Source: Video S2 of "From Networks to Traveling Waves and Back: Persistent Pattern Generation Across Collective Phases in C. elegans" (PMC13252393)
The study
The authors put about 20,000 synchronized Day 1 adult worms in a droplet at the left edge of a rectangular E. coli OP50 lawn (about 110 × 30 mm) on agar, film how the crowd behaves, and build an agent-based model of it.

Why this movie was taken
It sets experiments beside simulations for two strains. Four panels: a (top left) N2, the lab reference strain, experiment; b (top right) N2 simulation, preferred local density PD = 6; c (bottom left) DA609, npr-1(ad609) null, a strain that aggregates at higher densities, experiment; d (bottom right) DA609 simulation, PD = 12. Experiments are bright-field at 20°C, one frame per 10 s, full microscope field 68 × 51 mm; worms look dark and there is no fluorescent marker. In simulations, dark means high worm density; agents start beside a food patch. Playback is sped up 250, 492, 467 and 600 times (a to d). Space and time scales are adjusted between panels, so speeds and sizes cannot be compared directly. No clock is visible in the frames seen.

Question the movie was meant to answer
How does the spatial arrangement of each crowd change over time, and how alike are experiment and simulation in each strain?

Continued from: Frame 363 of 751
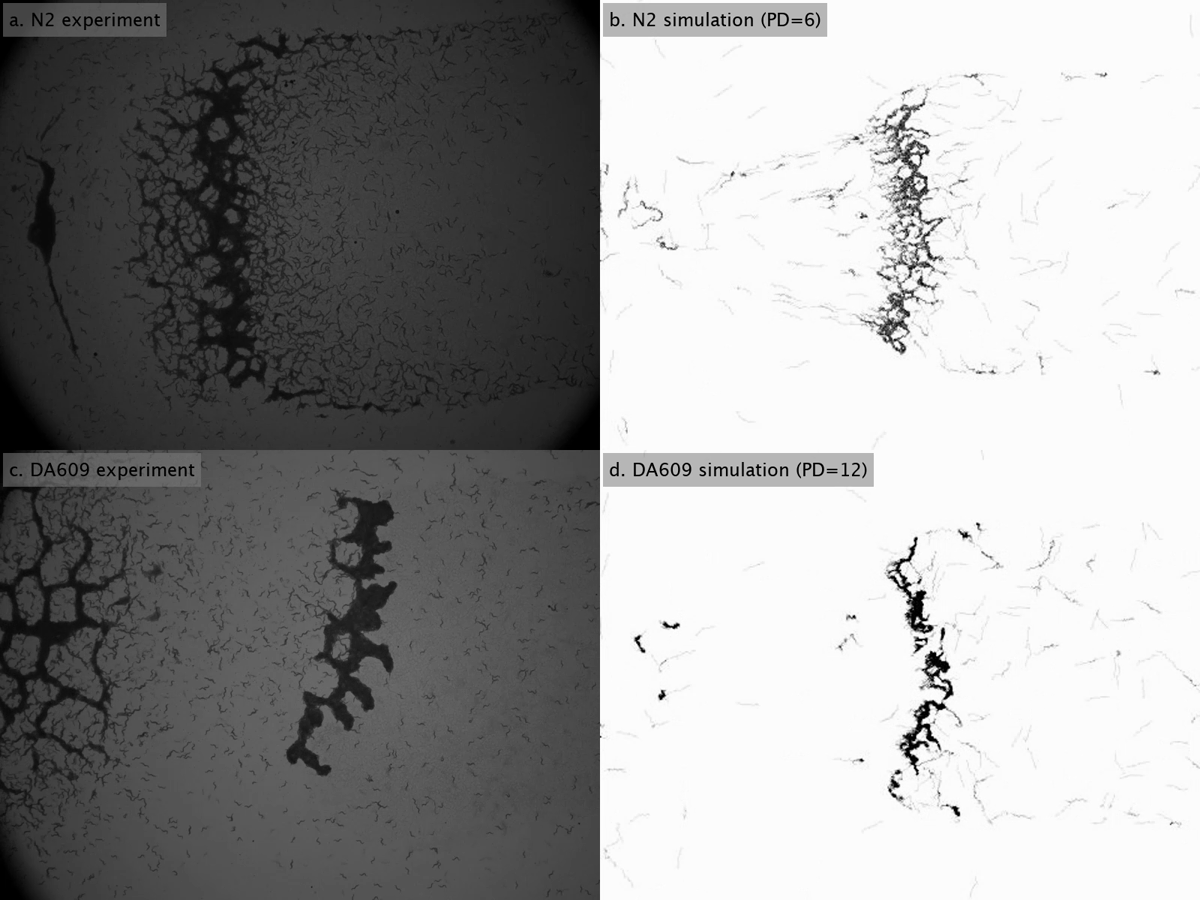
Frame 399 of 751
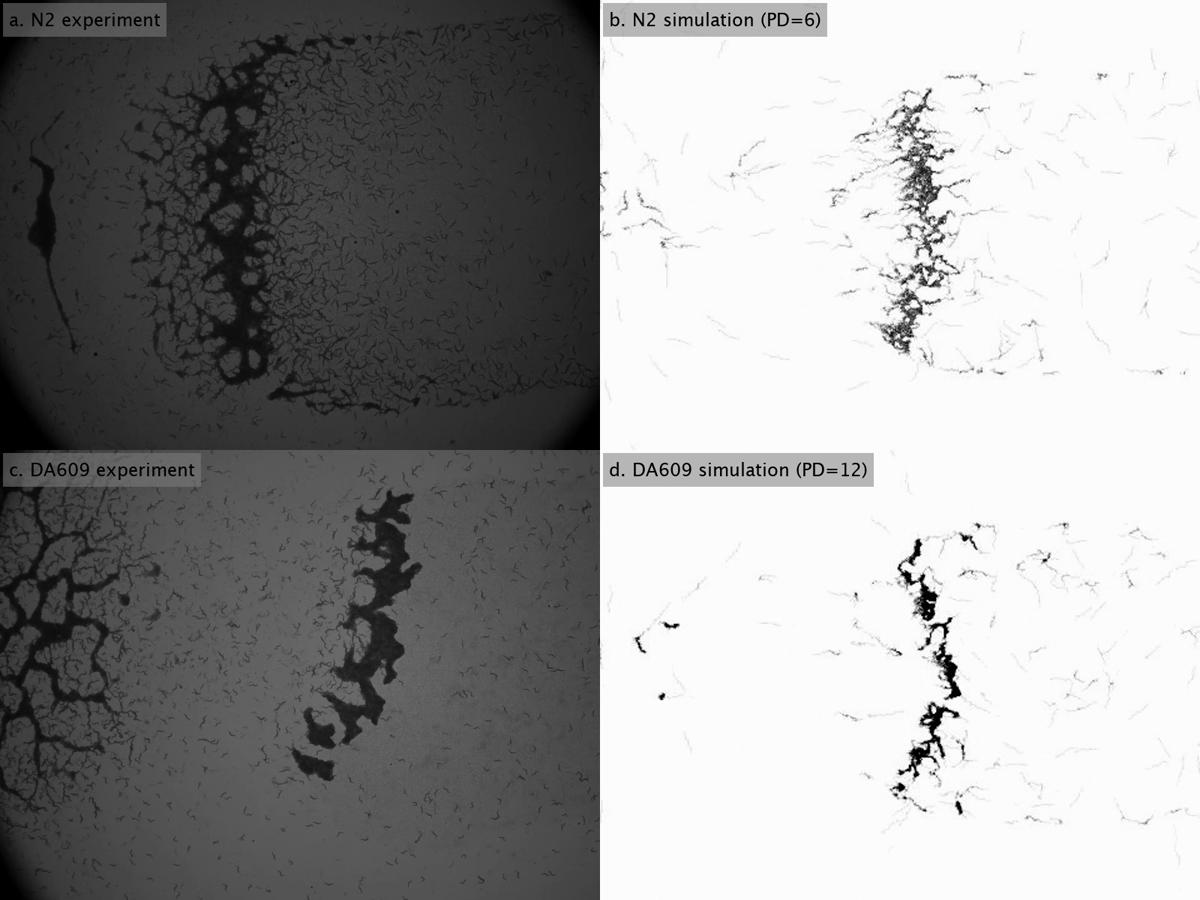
DA609 worms are breaking and rejoining their front again, but unevenly. The end that leads briefly loosened, then fused with its neighbours into a broad mass, while the lagging end has come apart into two compact groups. Worms there probably advance more slowly, so the difference in pace thins the bridges until they part. The source keeps draining: its thick strands have narrowed and some mesh walls have opened, leaving it more branched than net-like.

N2 worms edge forward without breaking up. Their band keeps its gaps and the rear mesh thins slightly, as expected if stragglers rejoin or disperse. The source barely changes. My earlier remark that the mesh-versus-solid contrast had weakened no longer holds: N2 stays a linked mesh, DA609 forms dense blocks.

PD = 6 agents have nearly lost their streams from the source, while their mesh band persists. PD = 12 agents tighten into dense segments with clearer breaks, and the small cluster trailing their band disperses, yet their source clumps remain. Preferred density alone thus reproduces linked versus fragmenting fronts, but not DA609's draining source network.

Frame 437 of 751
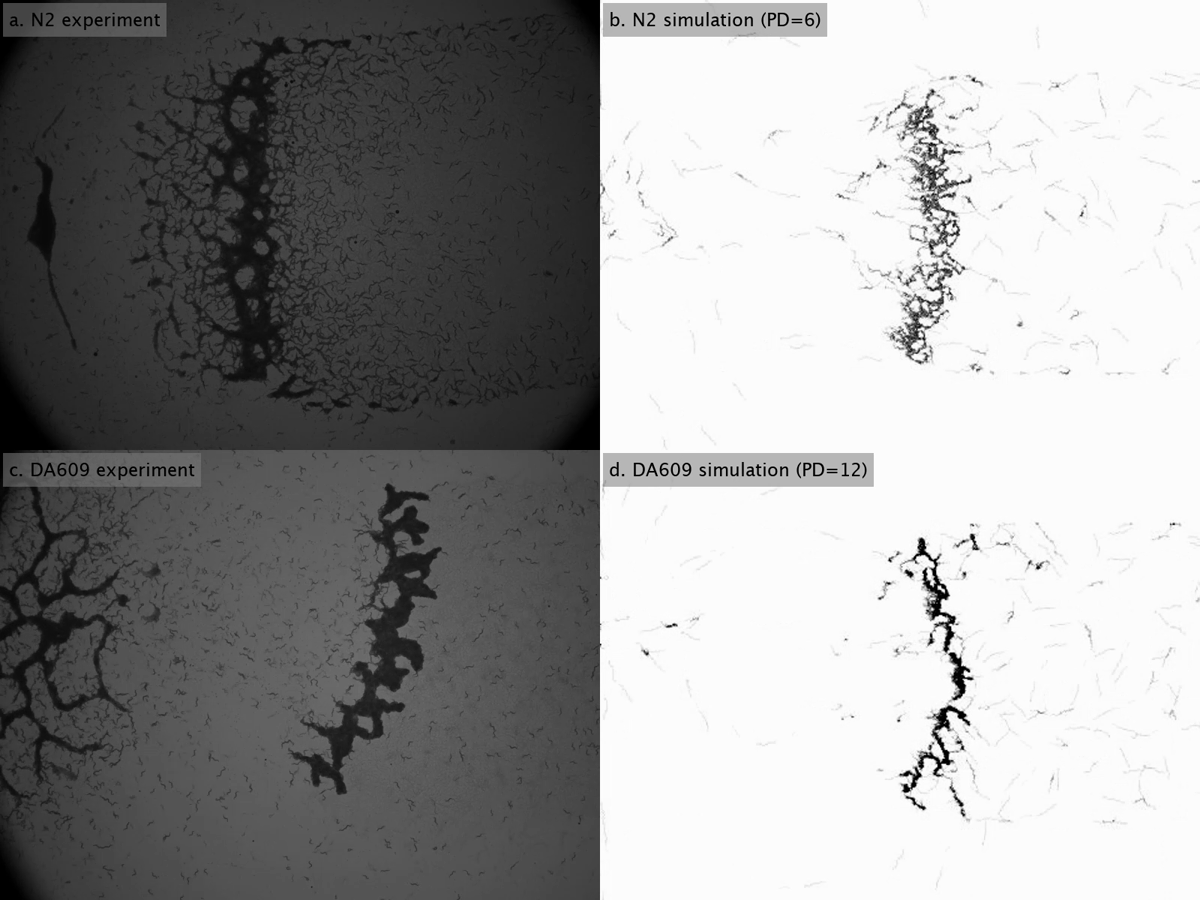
DA609 worms are repairing the lagging end of their front while loosening the leading one. The nearer of the two detached groups fused with the main band first, and the outer group then joined through it, while clefts later deepened between lobes at the leading end, leaving narrow bridges. Breaks thus shift along the front. Probably lobes stretch bridges as they move toward fresh food, and slower worms behind restore contact. The outermost tip creeps along the lawn's curved border, so this end meets its food later than the rest. In the source, more mesh walls have opened, leaving fewer, wider loops as worms leave.

N2 worms edge forward and tighten into a narrower, straighter band with rounder gaps, while the mesh behind thins. Stragglers probably catch up or disperse. The source shrinks only slightly, and worms along one rim break into short clumps.

PD = 6 agents open their band into a looser chain of loops. PD = 12 agents relink into a thinner, branched chain, and their source clumps have now nearly dissolved. My earlier contrast was therefore premature: the model source does drain, though as isolated clumps rather than a connected network.

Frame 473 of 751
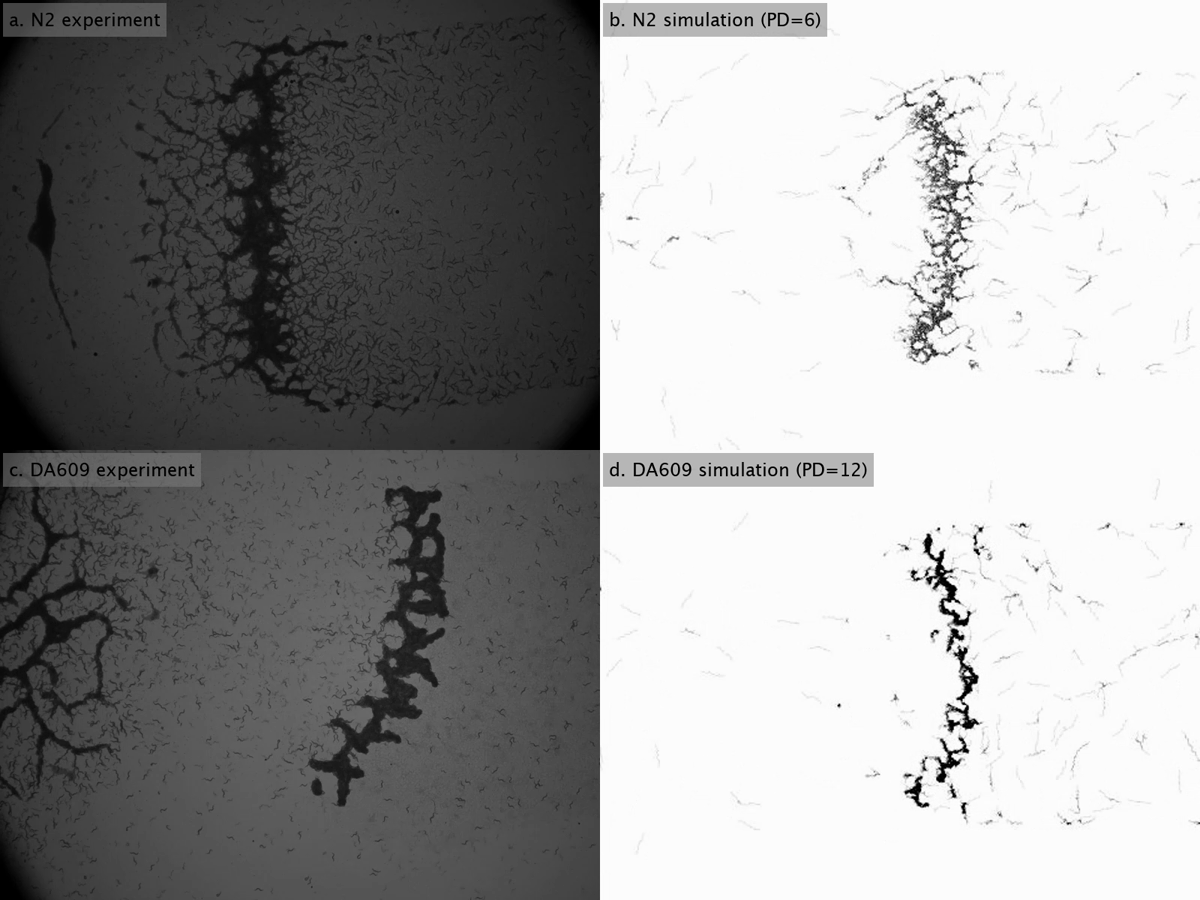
N2 worms are leaving their large gaps behind rather than closing them. The gaps stay over almost the same ground while the band edges forward, so they come to lie at its rear, where their walls thin and several open into notches; some smaller gaps fill with worms. Only small gaps stand near the leading edge, so the dense part looks narrower, spiky and nearly closed. The front probably forms a gap where its forward branches join around ground that was never packed. Farther behind, some strands no longer move: they are probably deposits or inactive animals rather than stragglers. Short clumps along one rim have joined into a thick file connected to the band. The source barely changes.

DA609 worms make new gaps at their leading end: clefts between lobes became enclosed gaps as the lobes linked up in front and advanced. At the lagging end, bridges thinned and a small clump was left behind, while source strands narrowed further. Mesh versus block is therefore a passing state, not a fixed strain difference as I suggested.

PD = 6 agents tighten their loops. PD = 12 agents break their chain into segments rather than enclosing gaps, and their last visible source clumps have dispersed, whereas DA609's network persists.

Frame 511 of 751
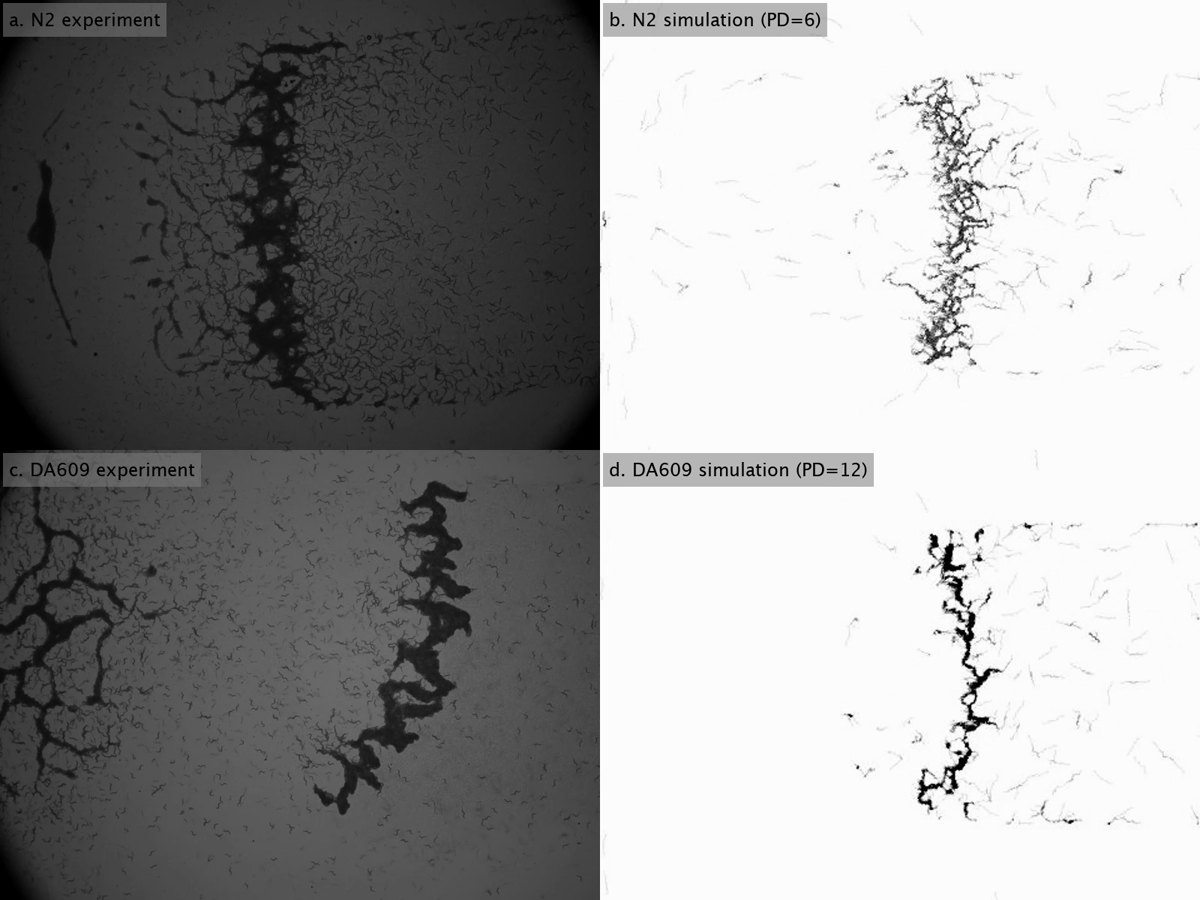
N2 worms are enclosing a new set of gaps as the band edges forward, mostly toward its leading side. Some form where forward branches join around unpacked ground; others open where worms had been packed. The gaps then hold their ground and widen as the band passes. Worms probably avoid or exhaust those spots, and neighbours shift to food beside them. Capillary pull alone, which would narrow gaps, would not produce this. The mesh nearest the band is still made of moving worms, while older streaks behind it stay fixed. The thick file along one rim is now only loosely joined to the band, and the source barely changes.

DA609 worms carry their gaps to the rear as well. The walls on the lawn side persist and push new lobes forward, while the rear walls thin to single worms and part, leaving one zigzag band. Those lobes probably follow remaining food at different rates. The clump left at the lagging end has rejoined, showing again that separation is temporary. The source remains a network of narrow strands.

PD = 6 agents loosen their band and lose trailing clusters. PD = 12 agents relink most segments into a branched chain, matching DA609's reconnection, though it stays thinner than the worms' broad lobes.

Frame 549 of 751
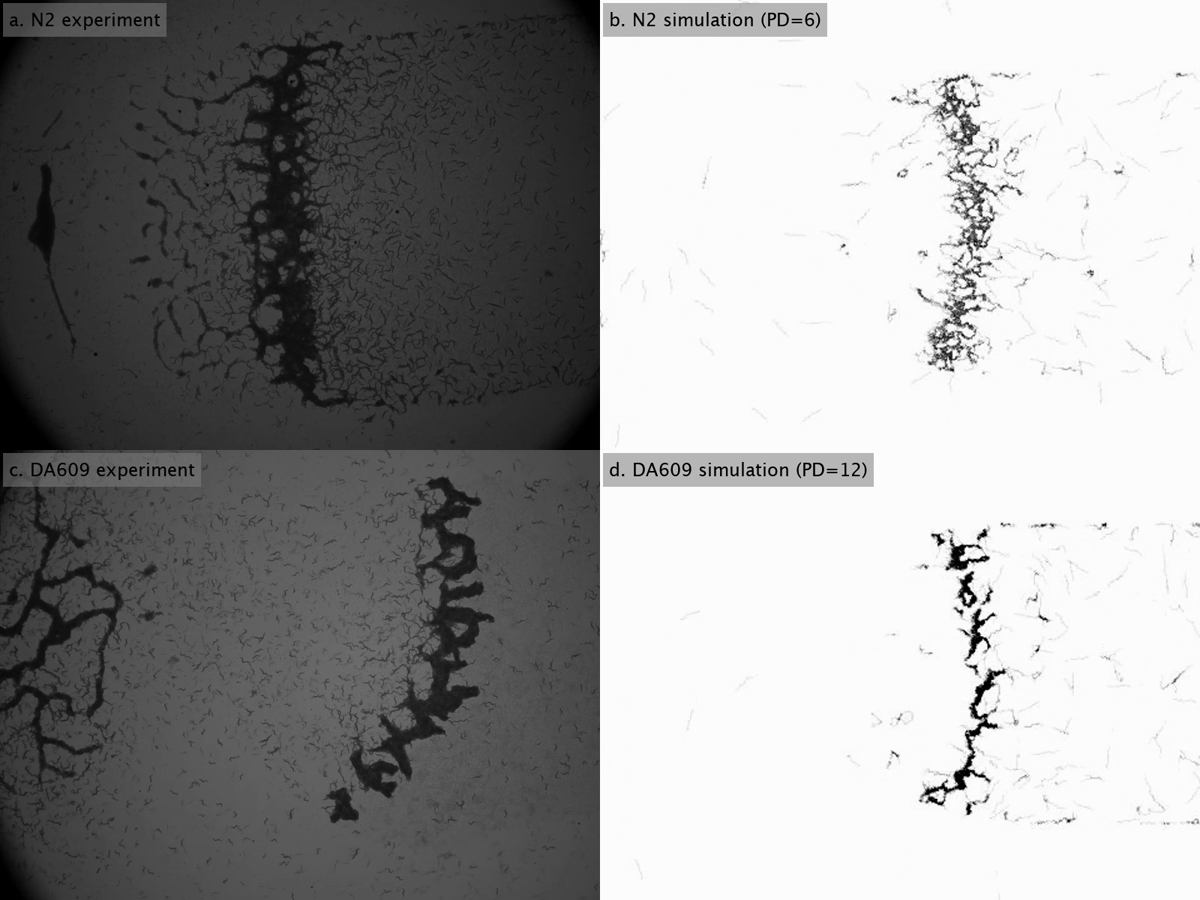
N2 worms are shifting their mass toward the leading side of the feeding band. As the band edges forward, its front becomes a denser strip, while many of the gaps come to lie along its rear, some as loops or notches. The holes stay put over the ground while worms gather on fresher food ahead, so the band passes over them instead of opening and closing at random. Behind, the mesh of worms thins and the smooth streaks left beyond it stay fixed. The source barely changes.

DA609 worms advance everywhere, least toward the lagging end, and farther forward lobes reshape into arches around gaps. At the lagging end, narrow bridges stretch and finally part, leaving a small clump behind again. Repeated separation there suggests that unequal advance strains the same weak link. The source strands narrow slightly but stay connected.

PD = 6 agents settle into a finer honeycomb, with fewer stragglers outside. PD = 12 agents break part of their chain into short segments, reproducing fragmentation but not the broad arches.

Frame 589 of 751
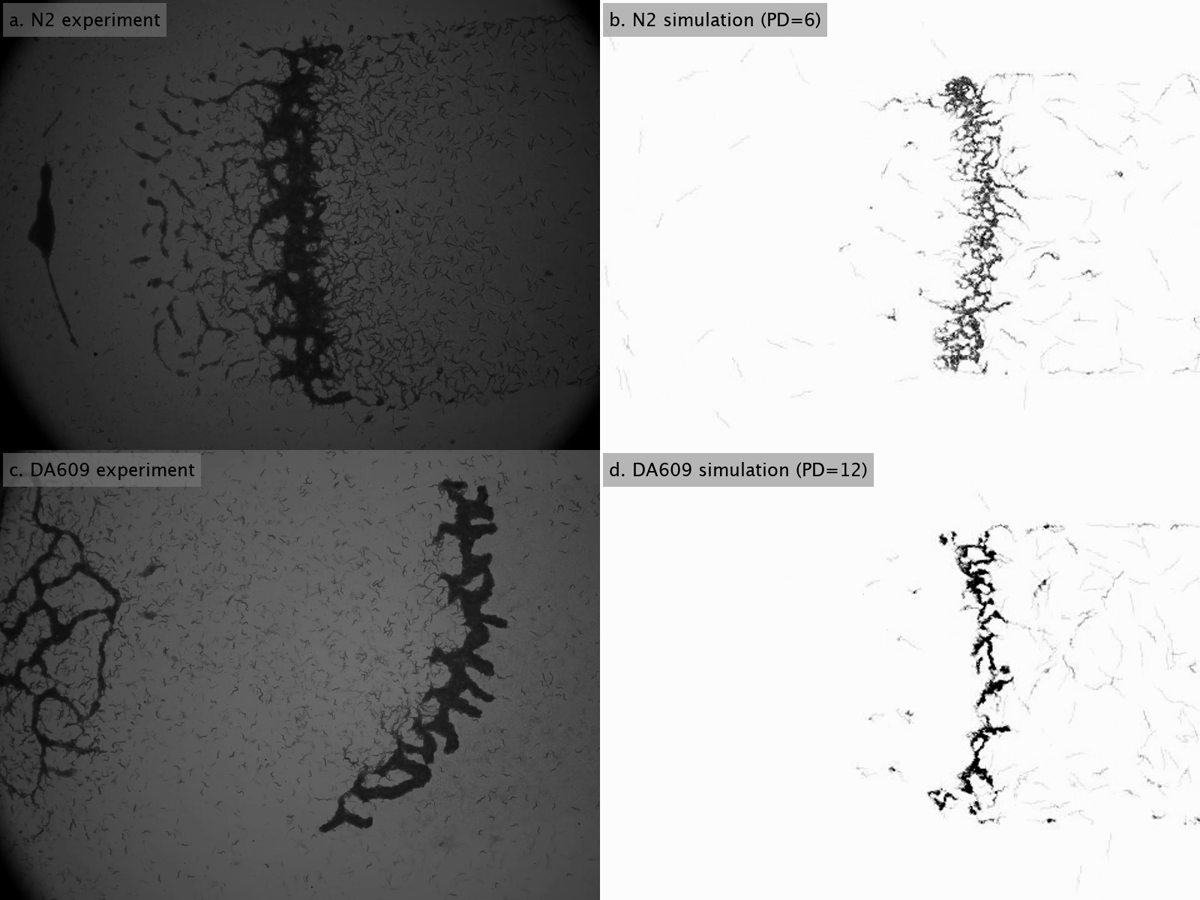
DA609 worms have mended the weak link at their lagging end while the whole front advances. The stray clump reconnects early in the interval by a thin bridge, and the neighbouring lobes swing round an elongated gap; this stretch moves farther than the rest and makes up some of its lag. The outermost tip gains no forward ground but spreads sideways along the lawn's curved border, so the band's bend follows the shape of its food at that end. Worms probably bridge the gap by spreading between groups, perhaps held by contact or by food remaining there. Farther forward, the arches lose their rear walls and new finger-like lobes grow ahead. The source strands narrow further but stay connected.

N2 worms draw their front into a narrower, straighter band. Rear loops open into notches and spurs, while many small gaps fill. This fits worms abandoning grazed ground behind and gathering ahead, though regrouping within the band probably contributes. Behind the remaining mesh, smooth streaks mark where packed walls stood; they do not move, so they are probably eggs, slime or displaced bacteria rather than files of worms. The source barely changes.

PD = 6 agents also narrow their mesh, keeping spurs on both sides. PD = 12 agents relink at one end but thin and break elsewhere, without DA609's thick, continuous band.

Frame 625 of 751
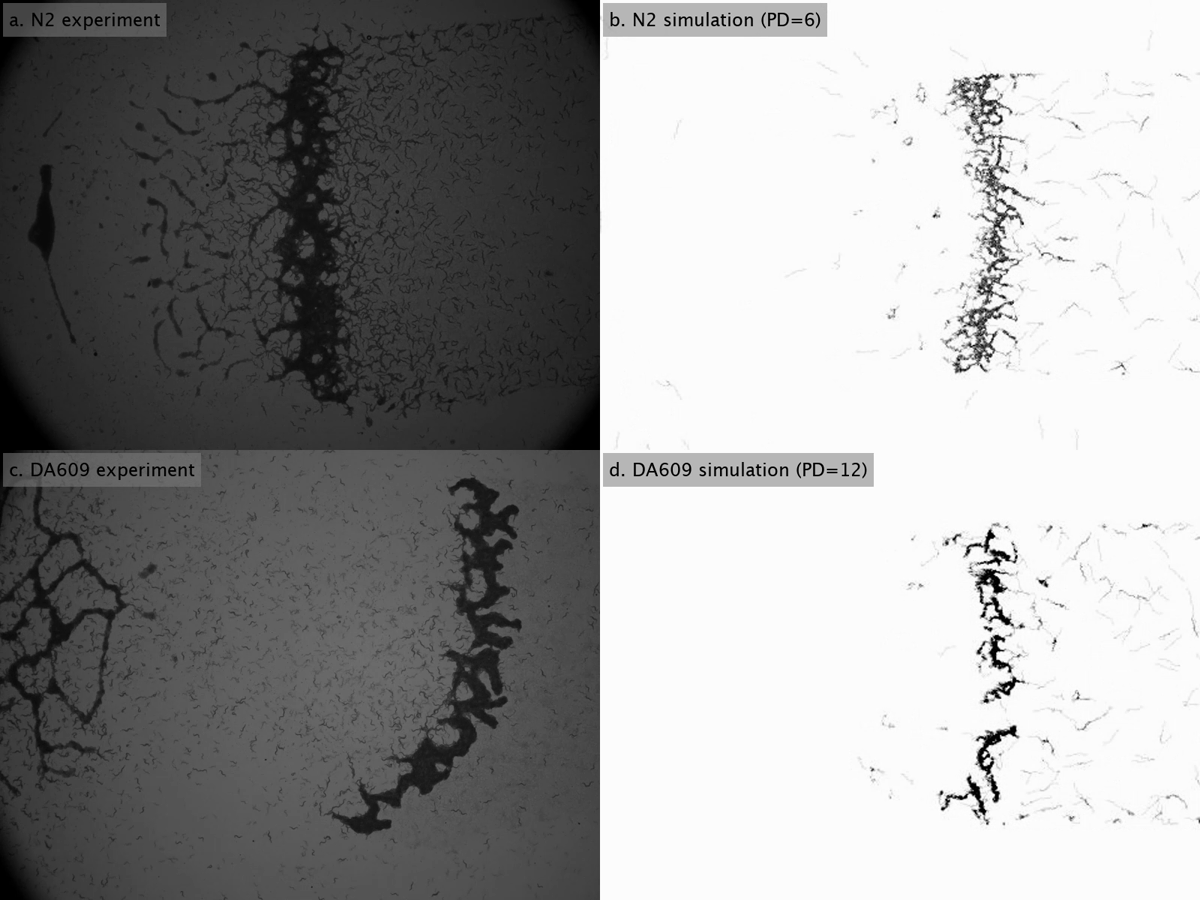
N2 worms are enclosing more gaps as their band creeps forward. Most new gaps trap ground that was not packed before, near the leading side, and then widen while the band moves past; its edges stay spiky. Opening and closing is therefore better read as a turnover: gaps enter at the front and fill or open at the rear. The short file trailing along one rim has mostly been absorbed, while the source barely changes.

DA609 worms fill in the weak part of their front. Near the lagging end, the elongated gap closes early as its rear strand thins away, and a thick, solid mass forms there. The tip clump parts from this mass for a short time, then rejoins it through a new arm and moves forward about as far as the rest of the front, so the band reinforces the link without losing pace there. Farther forward, fingers shorten and merge into uneven lobes as the band advances. The source strands shift, widening one loop, but stay connected.

PD = 6 agents shed their rear stream into small clusters, while their band stays meshed. PD = 12 agents open a clear break mid-band, where DA609 stays continuous.

